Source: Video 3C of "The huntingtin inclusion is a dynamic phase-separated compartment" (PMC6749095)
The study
The authors express exon 1 of human huntingtin with an expanded polyglutamine tract (72Q), fused to a fluorescent protein, in living Saccharomyces cerevisiae. They use light microscopy to study the aggregates this protein forms and what happens to the material in them.

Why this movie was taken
It is part of the work on Hsp104, a chaperone that can pull aggregated proteins apart. The cells carry both mHtt(72Q)-GFP (green) and Hsp104 tagged with mCherry at its own genomic locus (red). Two panels are shown side by side, green channel left and red channel right, covering the same area: part of the cytoplasm and vacuole of a cell, 3 µm wide in each panel. Spinning-disk confocal; 200 ms exposures taken alternately in red and green, so the two channels are not exactly simultaneous. Imaging settings were chosen using cells with GFP only, so that no GFP signal is seen in the red channel. The sequence has 12 frames covering about 5 s and is repeated 10 times in the file. No clock or scale bar is visible in the frames supplied.

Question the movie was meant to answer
How do the mHtt and Hsp104 signals in the cytoplasm compare in position over time?

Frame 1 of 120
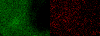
The yeast cytoplasm here holds two proteins: mHtt(72Q)-GFP, whose expanded polyglutamine tract drives self-association, and Hsp104-mCherry, made at its native level. From other work, Hsp104 is a hexameric AAA+ ATPase that, with Hsp70 and Hsp40, threads polypeptides through its central pore to extract them from aggregates; in yeast it also fragments amyloid, which can seed new aggregates. It is therefore not simply mHtt's opponent: yeast lacking Hsp104 do not form mHtt particles or inclusions at all (PMC8368079). The experiment asks whether Hsp104 accompanies mHtt assemblies as they move over a few seconds.

At this moment most of the mHtt in view is dispersed through the cytosol as molecules or assemblies too small to resolve. The vacuole excludes it, leaving a dark compartment with a curved border and a strip of cytoplasm beneath. One modest, blurred mHtt enrichment lies in the cytoplasm about 0.8 µm from the vacuole, with no sharp edge; it could be a small or out-of-focus assembly, or a loose local concentration. Hsp104 gives a much noisier, photon-poor signal, denser in the cytoplasm than over the vacuole, as expected for a largely cytosolic chaperone. Its scattered specks are close to photon noise, so none can be called a chaperone cluster, and no Hsp104 focus clearly matches the mHtt enrichment. Only persistence across frames could show whether the two travel together.

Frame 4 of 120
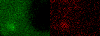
The mHtt enrichment now looks like a mobile assembly that probably carries Hsp104. Over about 1.3 s it shifted a few tenths of a micrometre away from the vacuole, mostly in the first step, then lingered there while standing out better from the dispersed pool. An Hsp104 concentration not detectable above noise at the start appeared in the same patch of cytoplasm and has persisted, though its shape and peak change, so it is more than photon noise.

The two peaks are offset by almost nothing to about 0.3 µm. The largest gap comes while mHtt moves less than 0.1 µm between its own exposures, so alternating exposures could explain it only if the particle jostled away and back in between. Bleed-through is unlikely, given the GFP-only control settings. Both signals strengthening together suggests that a particle already bearing chaperone drifted into focus; fresh Hsp104 recruitment remains possible. The assembly shows no clear shrinkage or splitting, so these frames support association, not disaggregation.

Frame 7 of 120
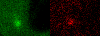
The mHtt assembly is diffusing through the cytosol and Hsp104 goes with it, which strengthens the case that they form one particle. The assembly first moved little more than 0.1 µm, then took two steps of roughly 0.4-0.5 µm in differing directions, the second toward the vacuole. Hsp104 spread into a dim smear midway, but its summed signal over the patch hardly fell and the smear is centred about halfway between the two mHtt positions, as a particle caught in motion would be. It then re-formed a clear peak close to mHtt's new position. The vacuole stayed put, so the cell did not drift. The turning path suggests diffusion rather than transport along a track, though three steps are few.

Hsp104 stays 0.2-0.3 µm from mHtt, always with a component toward the vacuole, even as the assembly changes direction. A slight channel misalignment therefore seems likely on top of the exposure delay; uneven binding is possible, but a tumbling particle would not keep the offset pointing one way. Both peaks finish brighter and more compact, probably because the particle moved into focus; growth cannot be excluded. Nothing shows Hsp104 dismantling it.

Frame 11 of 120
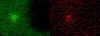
The mHtt assembly and its Hsp104 keep moving as one particle, and the mHtt assembly survives a temporary fade. Over the first half of this roughly 1.7 s interval, the mHtt assembly stayed near the same spot but became broad and dim. It then sharpened and jumped about 0.45 µm away from the cytoplasmic strip beneath the vacuole. Fading and recovery within about a second suggests the assembly wandered out of focus and back, not that Hsp104 dissolved it and it regrew. Hsp104 dimmed too but sharpened one frame before mHtt, as could happen if the particle refocused between alternating exposures.

The separation of the two peaks ranged from almost none to about 0.3 µm, so a fixed misalignment cannot be the whole explanation. Just before the jump, Hsp104 already lay about halfway along the path mHtt then took, displaced slightly toward the vacuole. An Hsp104 exposure falling between successive mHtt exposures of one diffusing particle, plus a small steady channel shift, accounts for most of the offset. Hsp104 ends as a patchy concentration well above its background; the patches within it are no more than noise, so they do not establish fragmentation.

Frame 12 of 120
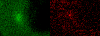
The mHtt assembly steps back toward the vacuole, by about 0.3 µm in roughly 0.4 s, and reaches almost the spot where the stronger Hsp104 peak lay one frame earlier. Hsp104 moves only about 0.1-0.2 µm, so the gap between the peaks narrows from about 0.3 to 0.15 µm. Hsp104 again seems to anticipate mHtt's next position. This fits one diffusing particle whose Hsp104 exposure falls between successive mHtt exposures, with a small misalignment adding to the offset.

The mHtt assembly is dimmer and slightly broader, probably from slight defocus or movement during the exposure; it recovered from a similar fade earlier, so this is not evidence of dissolution. Hsp104's patches give way to one small peak. Its exact shape is within the noise, but the Hsp104 concentration there is still well above anything elsewhere in the cytoplasm.

This is the last new frame before the sequence repeats. Over about 5 s, the movie supports Hsp104 travelling with a mobile mHtt assembly, but whether the chaperone is extracting mHtt from it remains open.

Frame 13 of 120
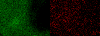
The apparent sudden fading and shift of the mHtt assembly is not a cellular event: the sequence has restarted, and the cell is back at its first moment, with the mHtt enrichment broad and weak and Hsp104 near photon noise. This is no sign of dissolution or chaperone release.

The restart does put the start and end of the 5 s side by side. The assembly's net displacement is only about 0.35 µm, no more than some of its single steps. That fits the turning, undirected diffusion inferred earlier better than sustained directed transport. The vacuole border and dispersed mHtt pool look much the same at both ends, so the cell stayed nearly still, although release from one small assembly could go unnoticed in that pool.

A faint Hsp104 speck lies about 0.1 µm from the initial mHtt centre, but others match it.

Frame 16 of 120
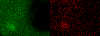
The mHtt assembly and its Hsp104 concentration are repeating their opening movements because the sequence is being replayed, so this is no second, independent case of association. The mHtt assembly takes one step of about 0.25 µm away from the vacuole, then moves less than 0.1 µm per frame while Hsp104 stays detectable in the same patch.

The second look shows the limit of one explanation. While mHtt lingers, the Hsp104 concentration shifts about 0.3 µm and then 0.3 µm in a different direction, without mHtt following. Hsp104 does not anticipate mHtt's next position here, and exposure delay would require an unseen excursion and return. Photon noise probably misplaces the Hsp104 centre by only 0.05-0.1 µm, so it adds to the changing offset but does not explain it alone; uneven chaperone binding or particle rotation is possible. The shared patch remains better evidence for association than exact peak distances, and mHtt shows no clear loss.

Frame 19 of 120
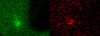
The mHtt assembly and its Hsp104 are again in the mobile phase of the replay, so nothing here is a new event. The mHtt assembly barely moves, then takes steps of about 0.4 and 0.5 µm, ending closer to the vacuole, and the Hsp104 concentration comes to rest beside it. Steps of this size give a rough diffusion coefficient near 0.08 µm²/s, though three are too few for a firm value.

At that rate the particle could travel about a quarter micrometre during one 200 ms exposure. Motion blur, along with noise, therefore probably explains why Hsp104 becomes spread out between the two large steps and then compact again, without any chaperone release and rebinding.

Hsp104 lies roughly 0.1-0.2 µm to the vacuole side of mHtt in the frames with a clear Hsp104 peak, whichever way the assembly steps. A second cell imaged the same way shows a shift of similar size in the same direction, so this part is most simply a small channel misalignment; noise and exposure delay add the variable part.

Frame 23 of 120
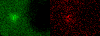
The replay returns to the assembly's fade and jump, and the order of the two signals fits one diffusing particle carrying Hsp104. The mHtt assembly goes broad and dim within about 0.1 µm of its starting spot, partly sharpens, then moves about 0.45 µm in one step. Hsp104 is compact while mHtt is still broad, and becomes diffuse about halfway along that path just before mHtt completes the move. If each Hsp104 exposure follows its mHtt partner, it probably caught the particle refocusing, then in motion.

Hsp104 stays on the vacuole side of mHtt, but by an amount that varies from roughly 0.05 to 0.25 µm, so any fixed shift is probably only about 0.1 µm and movement between exposures supplies the rest.

During the fade, a faint mHtt patch appears briefly about 1 µm away, farther from the vacuole, without clear Hsp104. It is probably another assembly crossing focus or noise, not evidence of a fragment.

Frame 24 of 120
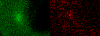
The mHtt assembly makes its last recorded move, the replay of a step already described: about 0.3 µm toward the vacuole, to within roughly 0.05 µm of where the stronger Hsp104 spot lay a frame earlier. Hsp104 shifts only about 0.15 µm, as expected if its exposure had already caught part of the same particle's move. The mHtt signal dims and spreads slightly, which fits defocus or motion blur better than loss of material.

Hsp104 now lies about 0.15 µm from mHtt mostly along the vacuole border, with a smaller component toward it. Over the whole sequence the offset is well described by an Hsp104 exposure midway between successive mHtt exposures plus a steady shift of a little over 0.1 µm; noise supplies much of the remaining 0.1 µm or so. Including the quiet intervals, the assembly's diffusion coefficient comes down to about 0.04 µm²/s, at which free diffusion could also leave a net displacement of only 0.35 µm, so confinement is unproven. Association remains supported; disaggregation is neither shown nor excluded.

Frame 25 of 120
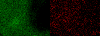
Nothing happened in the cell here: the sequence has restarted for a third pass. The mHtt assembly's sudden weakening and its shift away from the vacuole join the last moment to the first, and say nothing about dissolution or loss of Hsp104.

The restart does offer one check. The dispersed mHtt pool is about as bright at the end of the 5 s as at the start, while the assembly is clearer at the end. Bleaching of GFP was therefore probably slight, which leaves focus and motion blur as the likelier causes of the assembly's fades, although a small real change in its mHtt content could be hidden. The initial enrichment is so diffuse that its centre, and hence the net displacement of about 0.35 µm, is uncertain by perhaps 0.1 µm. Hsp104 still forms no cluster distinguishable from noise at this first moment, so association rests on the later shared movement.

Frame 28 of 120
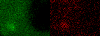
The mHtt assembly and its Hsp104 go through their opening moves again in the replay. The assembly steps away from the vacuole and then lingers, while an Hsp104 concentration emerges above the noise and persists nearby, ending about 0.4 µm across.

Even judged by the whole patch rather than its brightest point, Hsp104 shifts about 0.3 µm toward the upper cytoplasm beside the vacuole and then about as far back, while mHtt moves less than 0.1 µm per frame. An unseen excursion of the particle could do this: at roughly 0.04 µm²/s it would typically wander nearly 0.2 µm in 200 ms, so it could leave and return between mHtt exposures. The patch centre is uncertain by up to about 0.1 µm, so noise contributes but is not enough alone.

No other Hsp104 concentration in this cytoplasm is as dense, which favours enrichment on the assembly over chance overlap. The mHtt signal shows no clear loss.

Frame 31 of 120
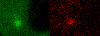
The replay returns to the mobile phase, so these are not new events: the mHtt assembly first moves only about 0.1 µm, then takes steps of about 0.4 and 0.5 µm in different directions, the last toward the vacuole, and its Hsp104 ends compact beside it.

What this pass adds is where the smeared Hsp104 lies. During the last large step it spreads over most of a micrometre, centred about halfway between mHtt's old and new positions once the small vacuole-ward shift is allowed for, and its total over the patch is nearly as high as before and after. This fits a moving particle whose Hsp104 exposure began after the mHtt exposure, and supports motion blur over chaperone release and rebinding. The smear's shape adds little: it is elongated obliquely rather than along the step, as so noisy a signal could be by chance. Hsp104's first position lies about 0.2 µm to the vacuole side of mHtt's path, so delay does not explain everything.

Both proteins are most concentrated at the last position, as refocusing of one particle would produce; simultaneous growth and recruitment are less likely but not excluded.

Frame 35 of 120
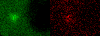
The mHtt assembly and Hsp104 repeat the fade and jump already described, so this pass adds no independent event. The mHtt assembly broadens and dims with almost no lateral shift, sharpens, then steps about 0.45 µm. Its recovery at nearly the same spot in under a second still favours defocus over release and reassembly of mHtt.

The jump is a good test of the single-particle reading. Just before it, Hsp104 lies about halfway along mHtt's coming path and roughly 0.2 µm to its vacuole side, having already moved about 0.35 µm; it then barely shifts while mHtt makes its step. A particle whose Hsp104 is recorded between mHtt exposures would give this order, and most of the sideways gap is no larger than the steady shift between the channels, with noise adding to it.

The final Hsp104 patch stands well above its background, but the two specks within it, about 0.25 µm apart, are near both the noise and the optical limit, so they do not show the assembly splitting. Association is supported by the shared neighbourhood and timing, not by exact tracking.

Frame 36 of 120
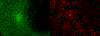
The mHtt assembly and its Hsp104 reach the end of the third replay with the same small move, so no independent evidence is added. The mHtt assembly steps about 0.3 µm toward the vacuole and dims as it spreads, while Hsp104 shifts only about 0.15 µm and ends roughly that far from mHtt.

This pass shows how little can be read from the fine structure of either signal. The mHtt core breaks into a few specks under 0.2 µm apart, below the optical limit, so they are probably photon noise in a dim, blurred particle rather than fragments or a hollow shell. Hsp104's single point is also narrower than the optics allow for a real source, so its two earlier specks becoming one does not show chaperone coalescing, and its position is uncertain by about 0.1 µm. The remaining offset is therefore compatible with one diffusing particle carrying both proteins. Whether Hsp104 is extracting mHtt cannot be judged here.

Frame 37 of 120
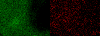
Nothing happened in the cell here: the sequence has restarted for a fourth pass. The mHtt assembly's abrupt weakening and its apparent shift of 0.3-0.4 µm only join the last moment to the first, so they show neither dissolution nor Hsp104 leaving it.

The lack of a clear Hsp104 focus at this first moment does not mean the mHtt assembly is free of chaperone. The mHtt enrichment itself is spread over roughly half a micrometre and rises only modestly above the dispersed pool, probably because the assembly is out of focus or moving. The same blur, in a much noisier signal, could bring Hsp104 close to the noise, and the speck about 0.1 µm from the mHtt centre is matched by others nearby. Hsp104's later appearance therefore cannot distinguish recruitment from refocusing of a particle that already carried it. The vacuole border again lies almost where it did at the end of the 5 s.

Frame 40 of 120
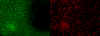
The mHtt assembly and its Hsp104 repeat their opening moves in the replay, adding no independent event: the mHtt assembly steps about 0.25 µm away from the vacuole, then lingers, moving under 0.1 µm per frame.

The first step is the clearest place to compare the proteins' positions. As the mHtt assembly becomes distinct there, Hsp104 emerges within about 0.1 µm of its centre, whether judged by the brightest point or the whole loose patch. Hsp104 then lies about 0.25 µm away toward the upper cytoplasm, and finally about 0.2 µm away on the vacuole side. A fixed channel shift cannot produce such a changing separation, so movement between exposures, noise and possibly uneven chaperone binding must supply most of it.

The final Hsp104 patch is broader and less peaked, while mHtt remains concentrated. That probably reflects blur and sparse photons rather than chaperone release, and gives no sign of mHtt extraction.

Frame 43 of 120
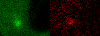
The mHtt assembly and its Hsp104 repeat the mobile phase, so no new event is added: the assembly moves about 0.1 µm, then about 0.4 and 0.5 µm, the last step toward the vacuole, where compact Hsp104 sits about 0.2 µm away.

That final Hsp104 spot argues for binding. A free Hsp104 hexamer, roughly 15 nm across, would probably diffuse at a micrometre squared per second or more and spread about a micrometre in 200 ms. Hsp104 concentrated within a few tenths of a micrometre must therefore be held by something slow, most simply the mHtt assembly. In fission yeast cytoplasm, 40 nm particles diffuse at about 0.3 µm²/s (PMC10027447), several times faster than the roughly 0.04 µm²/s estimated here, so the assembly is probably larger, perhaps 0.1-0.3 µm across.

Individual hexamers could still exchange continuously while the enrichment persists. Motion blur explains the midway smear but does not argue against chaperone turnover. The mHtt signal ends brighter, without visible extraction.

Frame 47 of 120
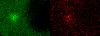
The mHtt assembly repeats its fade and jump in the replay. Its mHtt signal broadens and dims for two frames within about 0.1 µm of its place, partly sharpens, then steps roughly 0.45 µm.

The slow part of this sequence argues against dissolution. Freed mHtt molecules would probably diffuse at micrometres squared per second and leave a half-micrometre patch in well under 100 ms, yet the mHtt patch remains for about 0.8 s. The mHtt was therefore probably still held together, and seen out of focus. Hsp104 forms a compact spot within about 0.1 µm of the broad mHtt patch's centre during the fade, which supports binding, although a gap of about 0.25 µm ends the interval.

Intact mHtt does not make the chaperone inactive. In other work Hsp104 threads single chains quickly, but clearing aggregates takes minutes, so 5 s is too short to judge it.

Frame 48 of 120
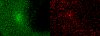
The mHtt assembly and its Hsp104 reach the end of the fourth replay, so this is no new event. The mHtt assembly steps about 0.3 µm toward the vacuole, dimming slightly, while Hsp104 shifts only about 0.1-0.2 µm and the gap between them narrows from about 0.3 to 0.15 µm.

Where the step ends says something about the assembly's state. Its centre remains about 0.6 µm from the vacuole border, with dispersed mHtt in between, and the assembly neither docks nor stops there in the recorded 5 s. In one model, yeast gathers amyloid-forming proteins by active transport into a deposit docked at the vacuole, the IPOD, which also contains Hsp104. A competing model from mHtt-expressing yeast has small, randomly moving particles colliding with and coalescing into a mobile, condensate-like inclusion (PMC8368079). This assembly behaves like such a small particle, with chaperone aboard, rather than part of a docked deposit. No collision or coalescence is seen. A vacuole surface above or below the focal plane could be missed, and 5 s cannot show whether the particle would later be captured or dismantled.

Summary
The cytosol holds a dispersed pool of mHtt, excluded from the vacuole, and one mobile mHtt assembly. In other work, Hsp104 extracts chains from aggregates by threading them through its pore, yet yeast also need it to form mHtt particles at all (PMC8368079). All the evidence comes from 12 frames (about 5 s), which the file repeats.

At 0 s the mHtt enrichment is broad and Hsp104 is indistinguishable from noise. By 1.3 s the assembly has stepped about 0.25 µm away from the vacuole, and Hsp104 is concentrated in the same patch. By 2.5 s it has taken two steps of 0.4-0.5 µm, with Hsp104 compact nearby. From about 2.5 to 3.8 s mHtt broadens, dims and partly recovers almost in place, probably through defocus. It then jumps about 0.45 µm by 4.2 s and steps back about 0.3 µm by 4.6 s. This turning path suggests diffusion, roughly 0.04 µm²/s. Hsp104 probably rides on the assembly, which shows no clear disassembly.

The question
The movie answers this largely, for one assembly. From frame 2 to frame 12 the densest Hsp104 in the cytoplasm is always within about 0.3 µm of the mHtt assembly, roughly two to six times stronger than any other local peak, and it follows the assembly's larger moves. Bleed-through does not explain this: in cells with GFP only, bright inclusions give no visible signal in the Hsp104 channel. The peaks lie from almost 0 to 0.3 µm apart. Most of that gap fits a single particle whose Hsp104 was recorded about midway between successive mHtt exposures, plus a steady shift of a little over 0.1 µm. A second dual-labelled cell shows a similar shift in the same direction, so it is probably channel misalignment. Hsp104 is undetectable in frame 1, so association at that moment is not shown. The later repeats add no evidence. One assembly in one cell supports association but cannot show how common it is, or whether Hsp104 is extracting mHtt, fragmenting it or helping to build it.

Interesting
1. The assembly moves slowly for a small particle but does not settle beside the vacuole. Particles of 40 nm move several times faster in fission yeast (PMC10027447), so it may be a mobile cluster 0.1-0.3 µm across, of the kind proposed to feed inclusions by random collision (PMC8368079), rather than part of a vacuole-docked IPOD. Confidence is low to moderate; longer 3D tracking with inert particles of known size and an IPOD marker would test this.

2. Hsp104 stays local although free hexamers should disperse within an exposure. It is probably bound, with individual hexamers possibly exchanging. I am fairly confident of binding; the offset needs no uneven binding, except perhaps in frame 3. Simultaneous two-colour imaging with bead registration would test the offset and FRAP the exchange. Acute guanidine or an ATPase mutant switched on after assemblies exist would test whether their lifetime depends on Hsp104 activity; losing Hsp104 earlier would stop them forming.

3. A faint mHtt patch about 1 µm from the assembly appears in one frame during the fade without clear Hsp104. It could be a second assembly with little chaperone, or noise. Confidence is very low; fast volumetric imaging of many assemblies, measuring Hsp104 per mHtt, would test whether chaperone loading varies.

